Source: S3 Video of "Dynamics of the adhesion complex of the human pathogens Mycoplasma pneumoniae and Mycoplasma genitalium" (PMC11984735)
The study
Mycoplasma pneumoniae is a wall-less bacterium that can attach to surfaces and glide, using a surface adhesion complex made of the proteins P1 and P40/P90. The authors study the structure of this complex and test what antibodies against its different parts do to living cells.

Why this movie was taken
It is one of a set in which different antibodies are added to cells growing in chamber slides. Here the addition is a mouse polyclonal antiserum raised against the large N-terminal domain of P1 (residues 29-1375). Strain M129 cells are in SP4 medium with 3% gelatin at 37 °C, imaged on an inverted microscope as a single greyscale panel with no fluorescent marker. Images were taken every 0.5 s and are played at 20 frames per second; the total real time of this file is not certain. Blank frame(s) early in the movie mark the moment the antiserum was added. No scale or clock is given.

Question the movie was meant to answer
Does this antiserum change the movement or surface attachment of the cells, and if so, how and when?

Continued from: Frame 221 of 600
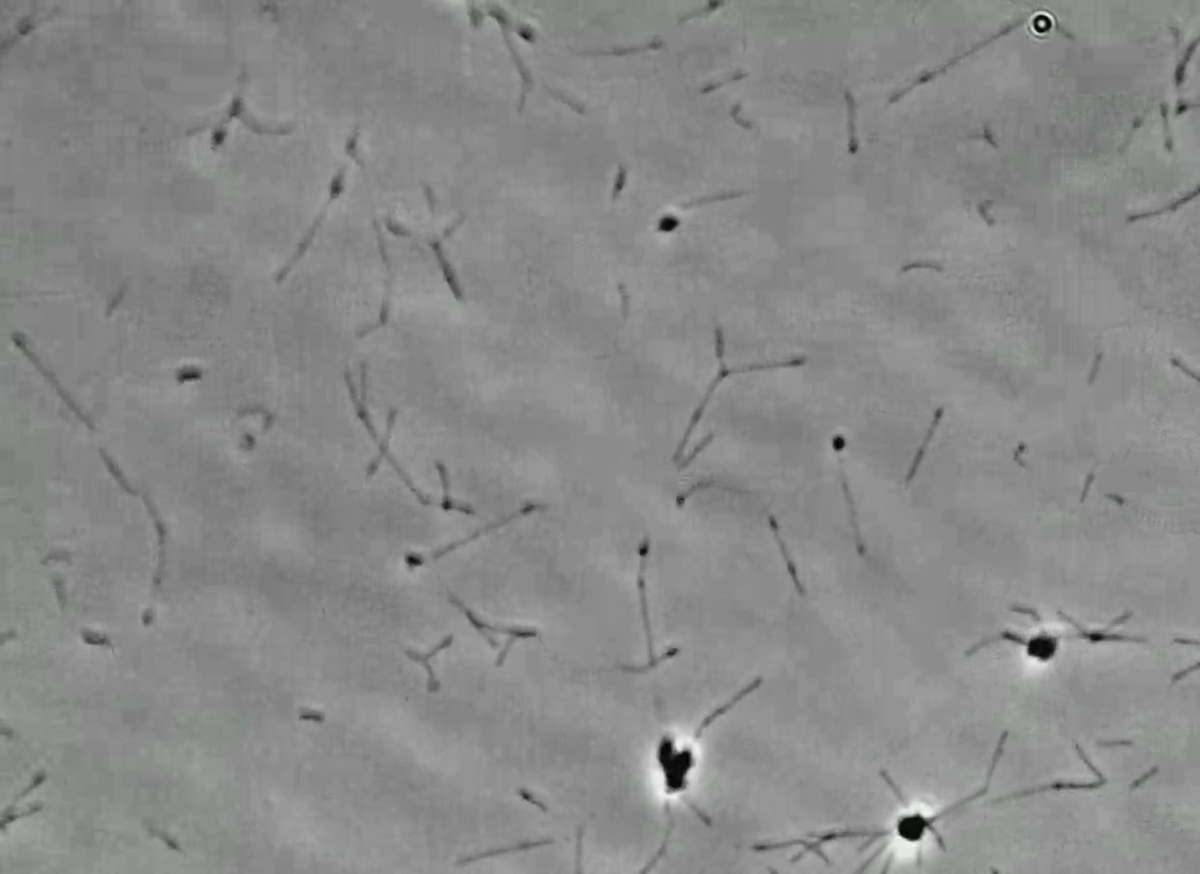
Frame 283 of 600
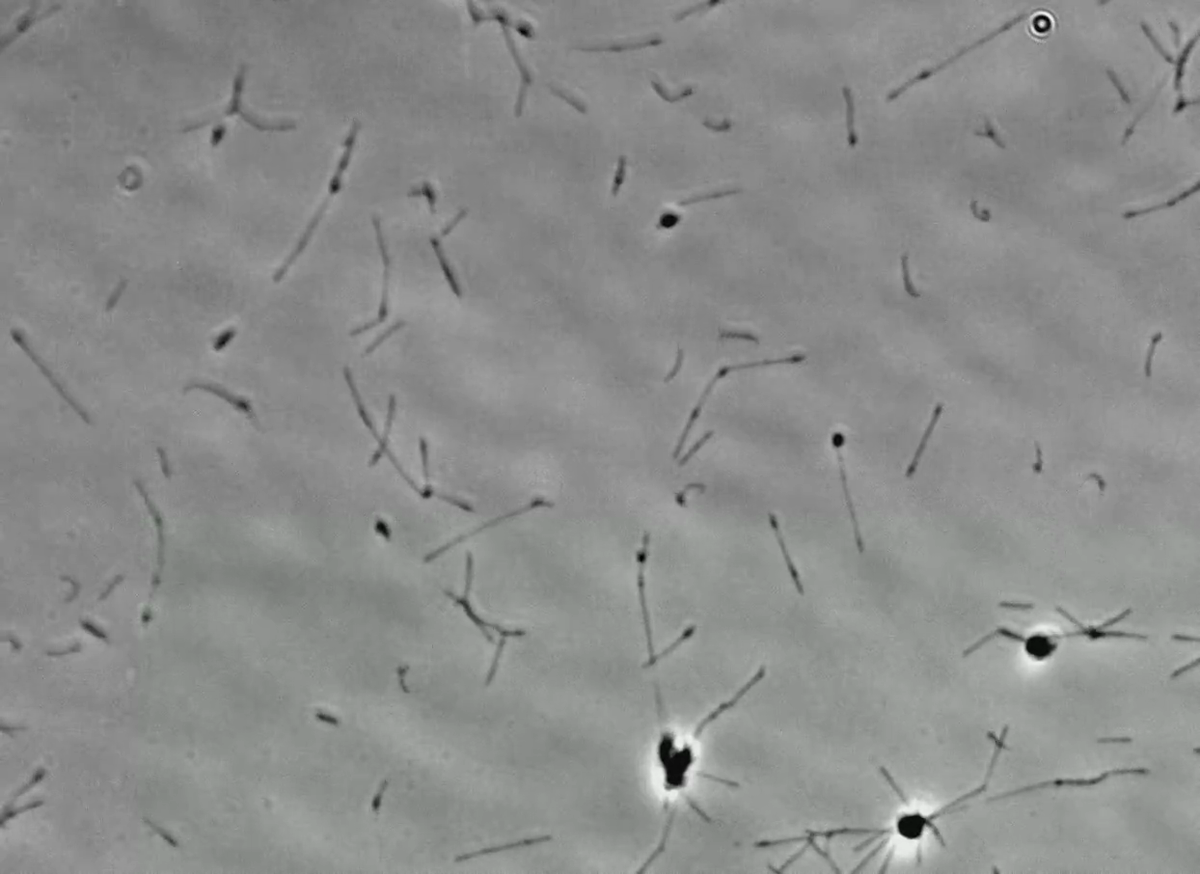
Gliding continues about 100 seconds of imaging after the addition, if frames are 0.5 s apart, but fewer cells take part than at baseline. With the view now clear, about a fifth of the short cells and fragments leave their place within ten frames, against nearly two fifths at the start. Those that move still go about as fast, so cells seem to be dropping out and not all slowing together. Antibody acting on some cells before others would give this, but so would time, handling or light.

Several groups come apart. The angled central chain loses its third arm late in the interval, leaving two curved cells nearby. On the long left-hand chain, the middle cell swings away from the upper filament, forms a side arm on the lower chain and is later gone from there. The dense cell at a filament's end moves off, and the small forked group scatters. These partings weaken the idea of strong crosslinking. One cell leaves its V-shaped partner, curves up to the next chain and then holds still beside it; that could be a normal pause or a local stall.

From other work, the sialic acid pocket lies in P40/P90 (PMC7560827), so antibody on P1's N-terminal domain could bind without covering it. That is a guess here. I see no mass detachment.

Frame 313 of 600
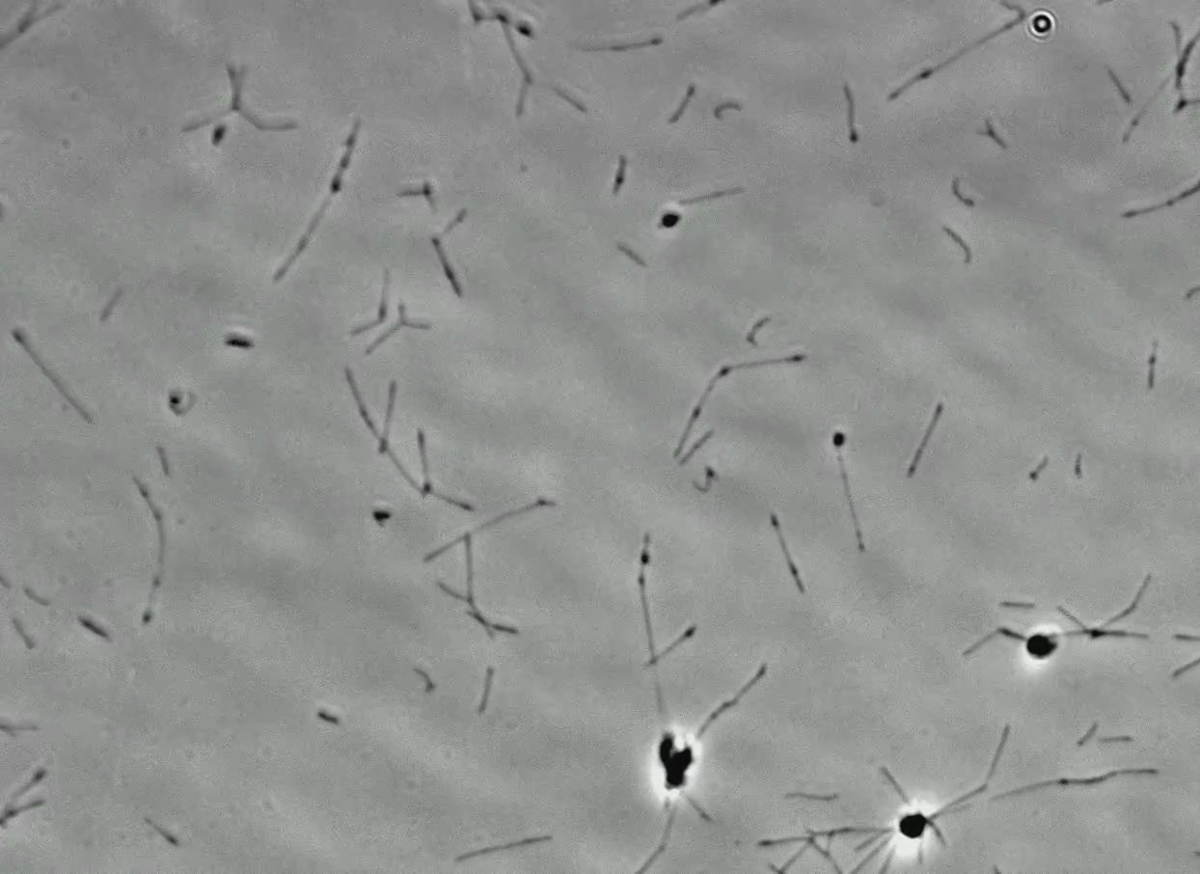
Gliding is still brisk in the cells that glide, roughly 115 seconds of imaging after the addition, if frames are 0.5 s apart, so their adhesins still bind and release. Movers travel as fast as before the addition, but they remain fewer: about a quarter of the short cells and fragments leave their place within ten frames, against nearly two fifths at baseline.

A small curved cell leaves the neighbourhood of the bent central chain and travels several of its own lengths across open surface. On a short left-hand chain, the upper cell slides down past its partner, slowly at first, then lodges against the adjacent cell to form a three-armed group. The branched chain below loses one arm while another reaches the filament above, and a short strand leaves the large central clump. A long cell curls into a tight ring while a dense neighbour swings back and forth with little net travel. Such turning could reflect partial blockade or a stuck pole, but untreated cells also curled.

I still see no mass detachment. One defocused body drifting near the upper left is probably suspended, but its origin is unseen. Antibody may so far be affecting only part of the population, or none of the loss may be due to it.

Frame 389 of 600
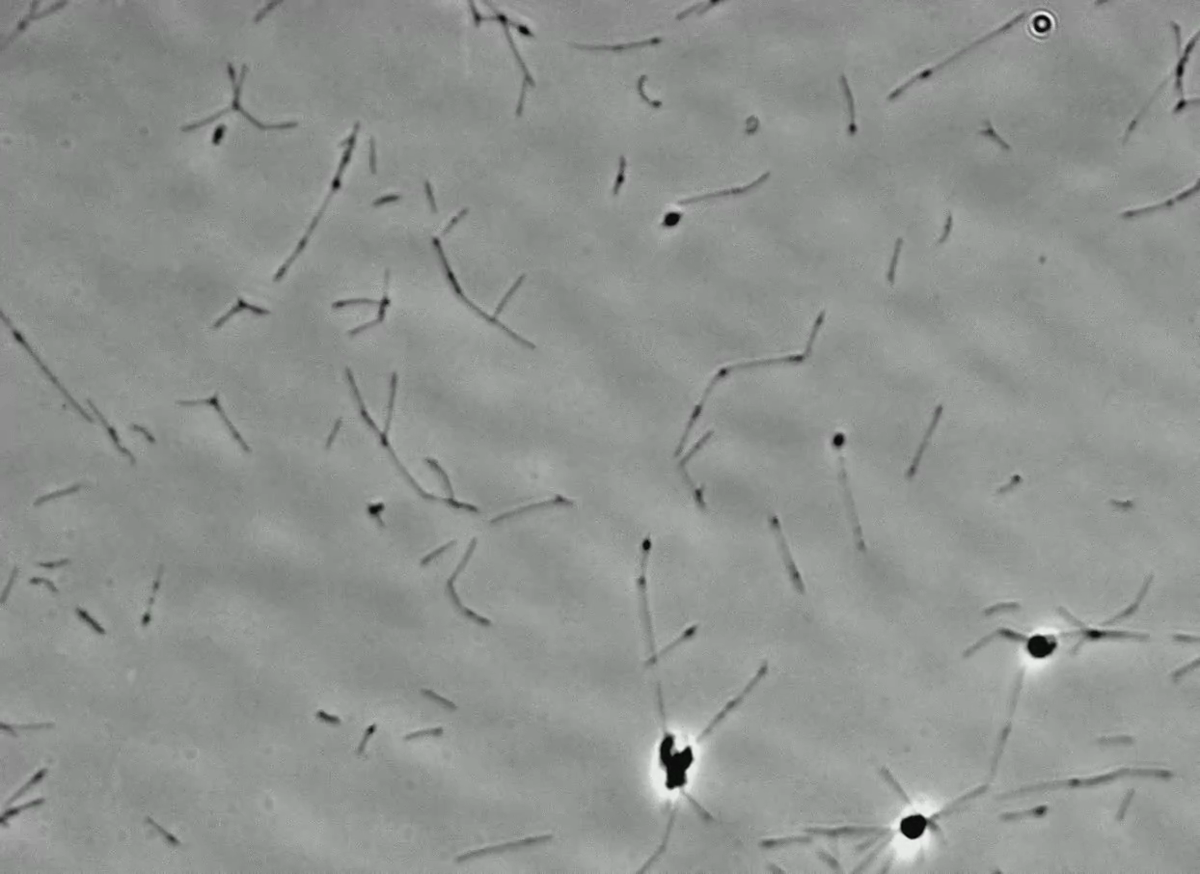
Gliding continues about 150 seconds of imaging after the addition, if frames are 0.5 s apart, and several cells join neighbours and stay. A curled cell turns on the free end of the bent central chain, then opens out and straightens as its new terminal arm. A short cell meets the filament to its left, swings around the tip and remains as part of a branched chain. Others extend the long left-hand filament and the strand beside the small dense body, and a strand now spans the gap between two large clumps.

Antibody bridging could stabilise such contacts, but untreated cells made similar ones, and the number of free short pieces does not fall, so the population is not clumping overall. Partings also continue: the long left arc breaks up, and the crossed filament separates from its neighbours. Two compact, dense bodies on the left open into angled groups, showing that their tight shape was reversible.

Several strands leave the lower clump, by gliding or detachment, but most cells stay attached. P1-dependent adhesion therefore probably remains functional, even though gliding cells are still fewer than at baseline.

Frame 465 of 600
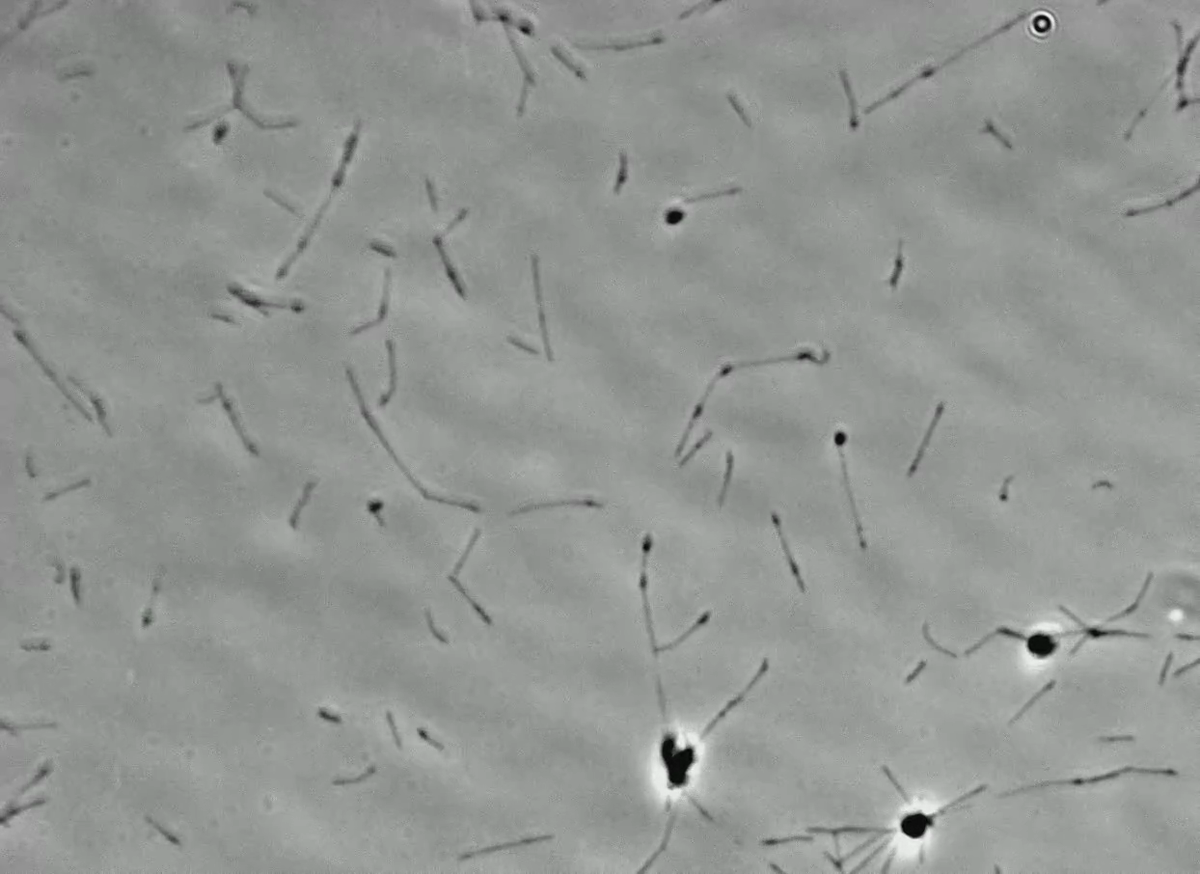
Contacts between cells keep breaking about 190 seconds of imaging after the addition, if frames are 0.5 s apart, which argues against firm antibody crosslinking. One small curved cell slides up the long left-hand chain, crosses it, sticks out as an arm on the far side, then leaves as a free cell. It must still bind, pull and release while touching a neighbour. Three short cells near the lower clump meet in a cross and soon part again.

The strand between the two large clumps is lost, a branched chain sheds its lower half, and the bent central chain loses its lower arm, which straightens as a free cell nearby. Its other end lost its straight arm and now carries a hooked cell. Motor pull probably breaks these weak junctions.

Joining continues, at a compact left-hand group for example, so weak bridging remains possible. Most cells stay attached; a newly defocused body by the right-hand clump is probably suspended, origin unseen. The cells that glide are not clearly slowed, at about one cell length in ten or eleven frames, but only about a fifth of the short cells and fragments do so at any moment, roughly half the baseline share.

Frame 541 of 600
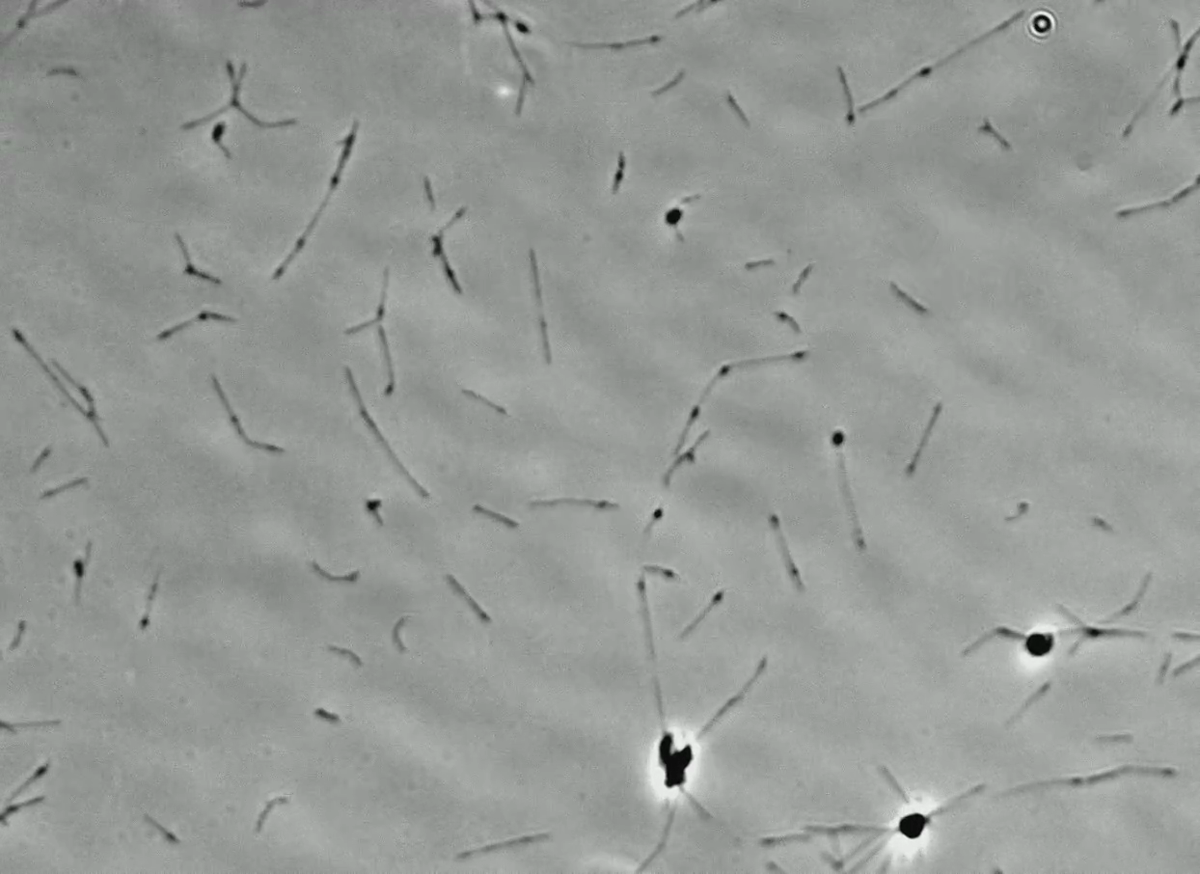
Gliding and parting continue about 230 seconds of imaging after the addition, if frames are 0.5 s apart, so the adhesion complex still binds and releases in many cells. The hooked cell on the bent central chain swings outward, breaks free, circles tightly beside the chain and then straightens. A cell above and to its right gains a side arm, becomes an end-to-end pair and separates again. The strand from the large central clump sheds its side arm early and its dense end cell late, and the long chain to its left loses its lower arm.

Joining also persists: a short cell curls onto the bent chain's lower end and stays, so weak bridging remains possible.

A defocused body drifts steadily across the field past cells that do not follow it. This supports calling it suspended, and shows that attached cells resist the medium's movement. Several straight filaments never shift, but long ones were still at baseline too. The share of short cells and fragments on the move stays a little above a fifth, well under the baseline share but not falling further, and those moving keep their speed. I see no complete stall and no release.

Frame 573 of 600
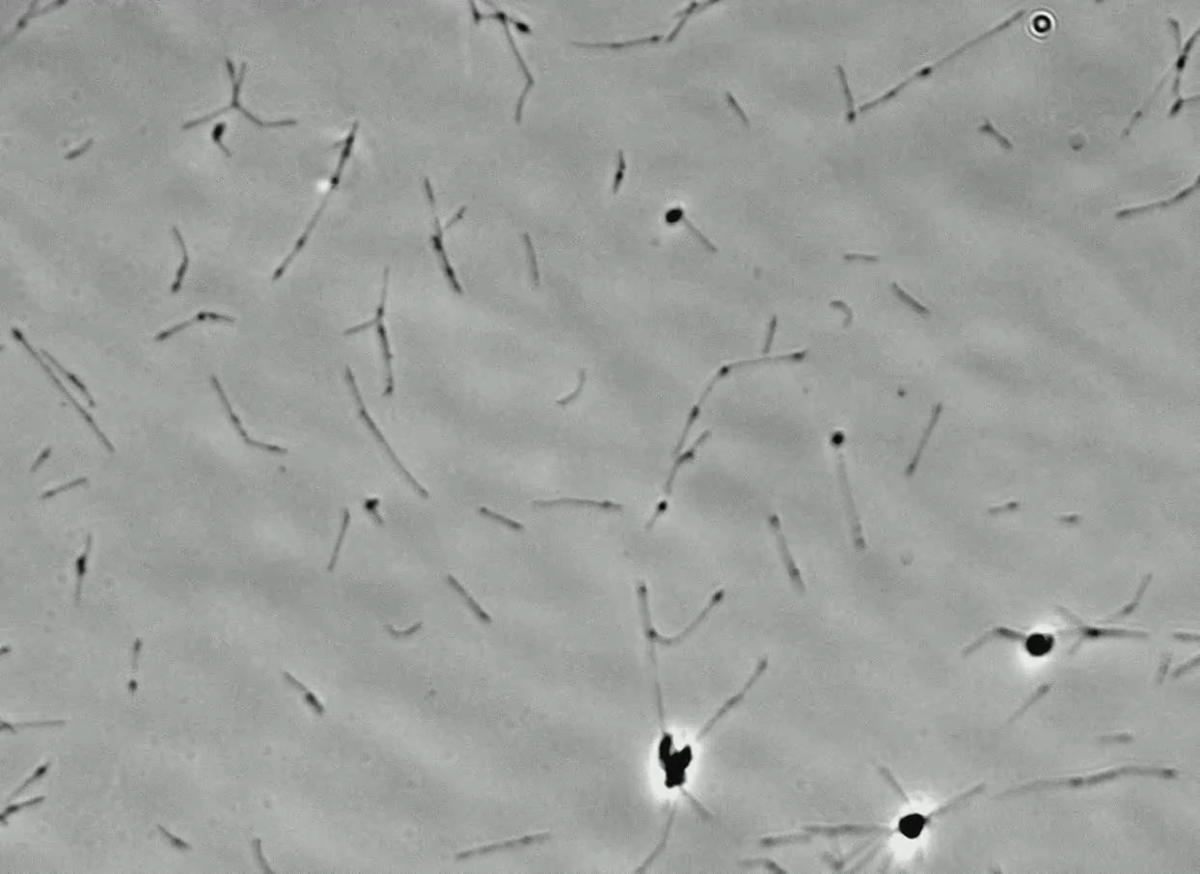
Gliding continues about 245 seconds of imaging after the addition, if frames are 0.5 s apart, and even a still, straight filament can hold motile cells. Near the field's centre, one such filament parts midway: its lower half slides off its partner, curls and moves away. It was probably two cells end to end, so the stillness of straight filaments that I noted earlier need not mean their adhesins are locked.

Joining is frequent. The curled cell at the tip of the large central clump's strand crosses to a free cell, and the pair bends back to form a side arm lower on the strand. Another cell glides steadily to a three-armed chain and settles along its lower arm, while a third lines up with a short dense cell. Antibody bridging could prolong such contacts, but chance meetings between gliders suffice. One arm of a V-shaped pair swings quickly around its junction, which therefore remains flexible.

I still see no general stall or release, so P1-dependent cycling probably continues.

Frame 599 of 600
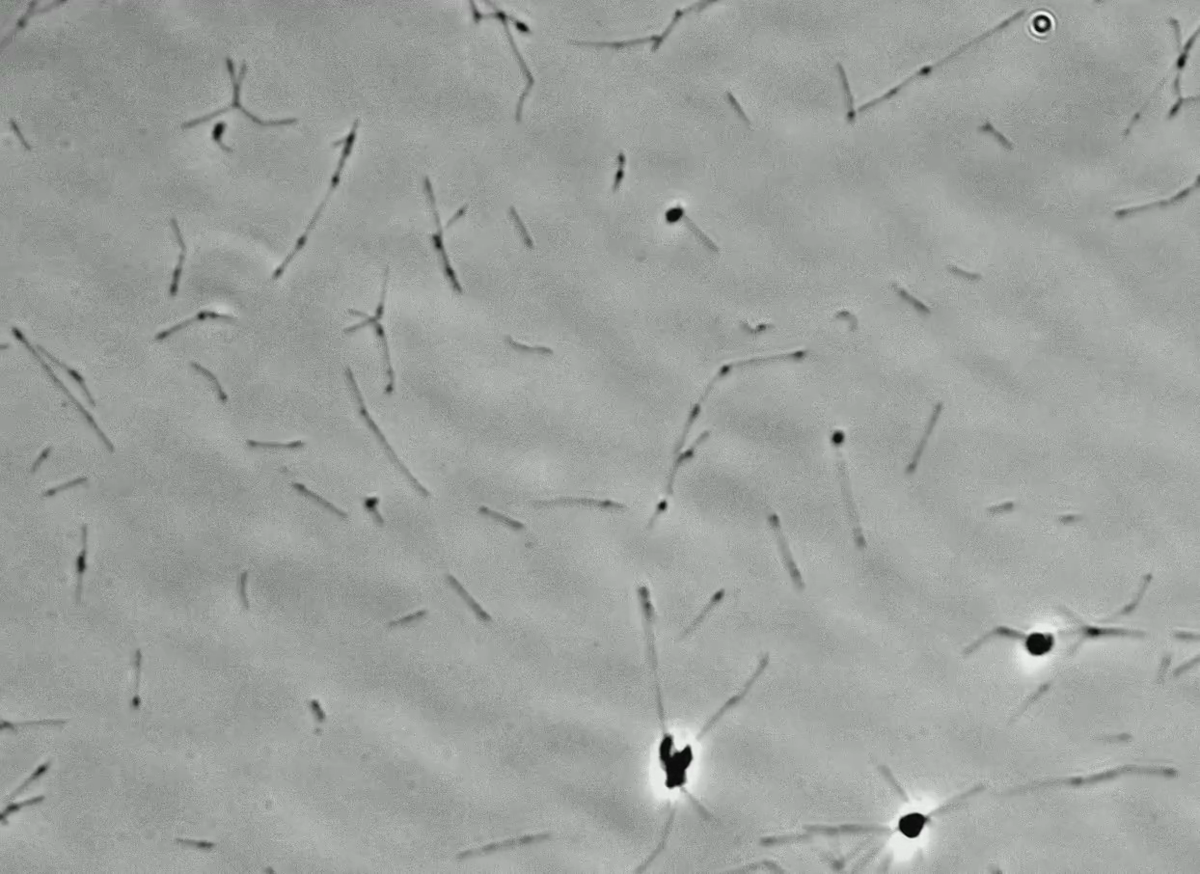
Gliding continues to the last frames, about 260 seconds of imaging after the addition if frames are 0.5 s apart, so the adhesion complex still works in some cells, but it is now the exception among the short ones. About 17% of the short cells and fragments leave their place within ten frames, against about 38% before the addition, and most of the rest lie flat and still. Over the last fifty frames the typical mover is also somewhat slower than at baseline.

The fastest cells are not impaired. Low on the left, a pair parts and its slender member travels two to three of its own lengths in about 22 frames, as fast as the quicker baseline cells. The bent filament on the left holds still, then splits late and abruptly into two cells that move apart. The side arm on the large central clump's strand also separates at the end. Both argue again against tight crosslinking. A suspended body drifts past attached cells without carrying them along, showing that their grip holds.

Overall, cells stay attached while fewer of them glide. Antibody that stops adhesin cycling in part of the population without breaking its grip would look like this, but ageing, light or handling could too, and this movie cannot separate them.

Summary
*Mycoplasma pneumoniae* attaches and glides with the same surface complex, P1-P40/P90, at its attachment organelle. In the favoured model, an internal motor pulls adhesins through repeated binding and release. Before the addition (frames 1-79, about 40 s if frames are 0.5 s apart), many single cells glided and curled, while most chains and clumps stayed put. The antiserum was probably added at frames 80-82, when the view was lost, and recording may have paused then. By frame 83 cells were still attached, and by frame 87 some were moving.

Over the next 260 s or so, cells circled, crossed open surface, joined neighbours and parted from them. Fewer took part: the share of short cells and fragments leaving their place within ten frames was about 38% in frames 1-10, roughly a fifth to a quarter through most of frames 260-560, and 17% at the end. Movers kept their speed, about one cell length in ten frames, until the last fifty frames, when the typical mover was slower. The area covered by cells did not fall, and suspended bodies drifted past attached cells without carrying them along.

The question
The movie answers this partly. Attachment does not visibly change: there is no wave of release, and the main clumps and several chains keep their places to frame 599. Movement falls but does not stop: the share of moving short cells roughly halves, gradually and without a sudden arrest, while those still gliding move at nearly their old speed until late. The exact onset is hidden, because compression spoils about frames 40-200.

In the companion movie with antiserum to the whole P1 ectodomain, the same measure falls further, from about 55% to 10%, again without a loss of cells. In earlier work, P1 monoclonal antibodies slowed gliding over time and then detached cells (PMC4923136); detachment is not seen here. There is no control serum in this file, the clean baseline is only about 10 s, and bound antibody is not visible. The decline therefore follows the antiserum but cannot be credited to it.

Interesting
1. Gliding is lost more in the number of moving cells than in their speed. Antibody might stop a cell only once enough adhesins are held, or cells may differ in sensitivity; both are guesses. I am fairly sure of the drop and unsure of its cause. Single-cell tracking with labelled antibody and pre-immune serum would test it.

2. Some single cells and filaments stay in place while neighbours glide, and one still filament later split and its lower half glided away. Opposed pulling by joined cells, or differences in organelle number or maturity, could explain this; it is a guess. Curled short cells also become somewhat fewer late, but about a third of movers are curled both early and late, so this may partly follow from there being fewer movers. Tagged organelle proteins and tracking through division would help.

3. Cells repeatedly join and part, which argues against strong crosslinking. I am confident of the partings, but weak antibody bridging remains possible. Contact durations could be compared before and after intact IgG, Fab fragments and control IgG.

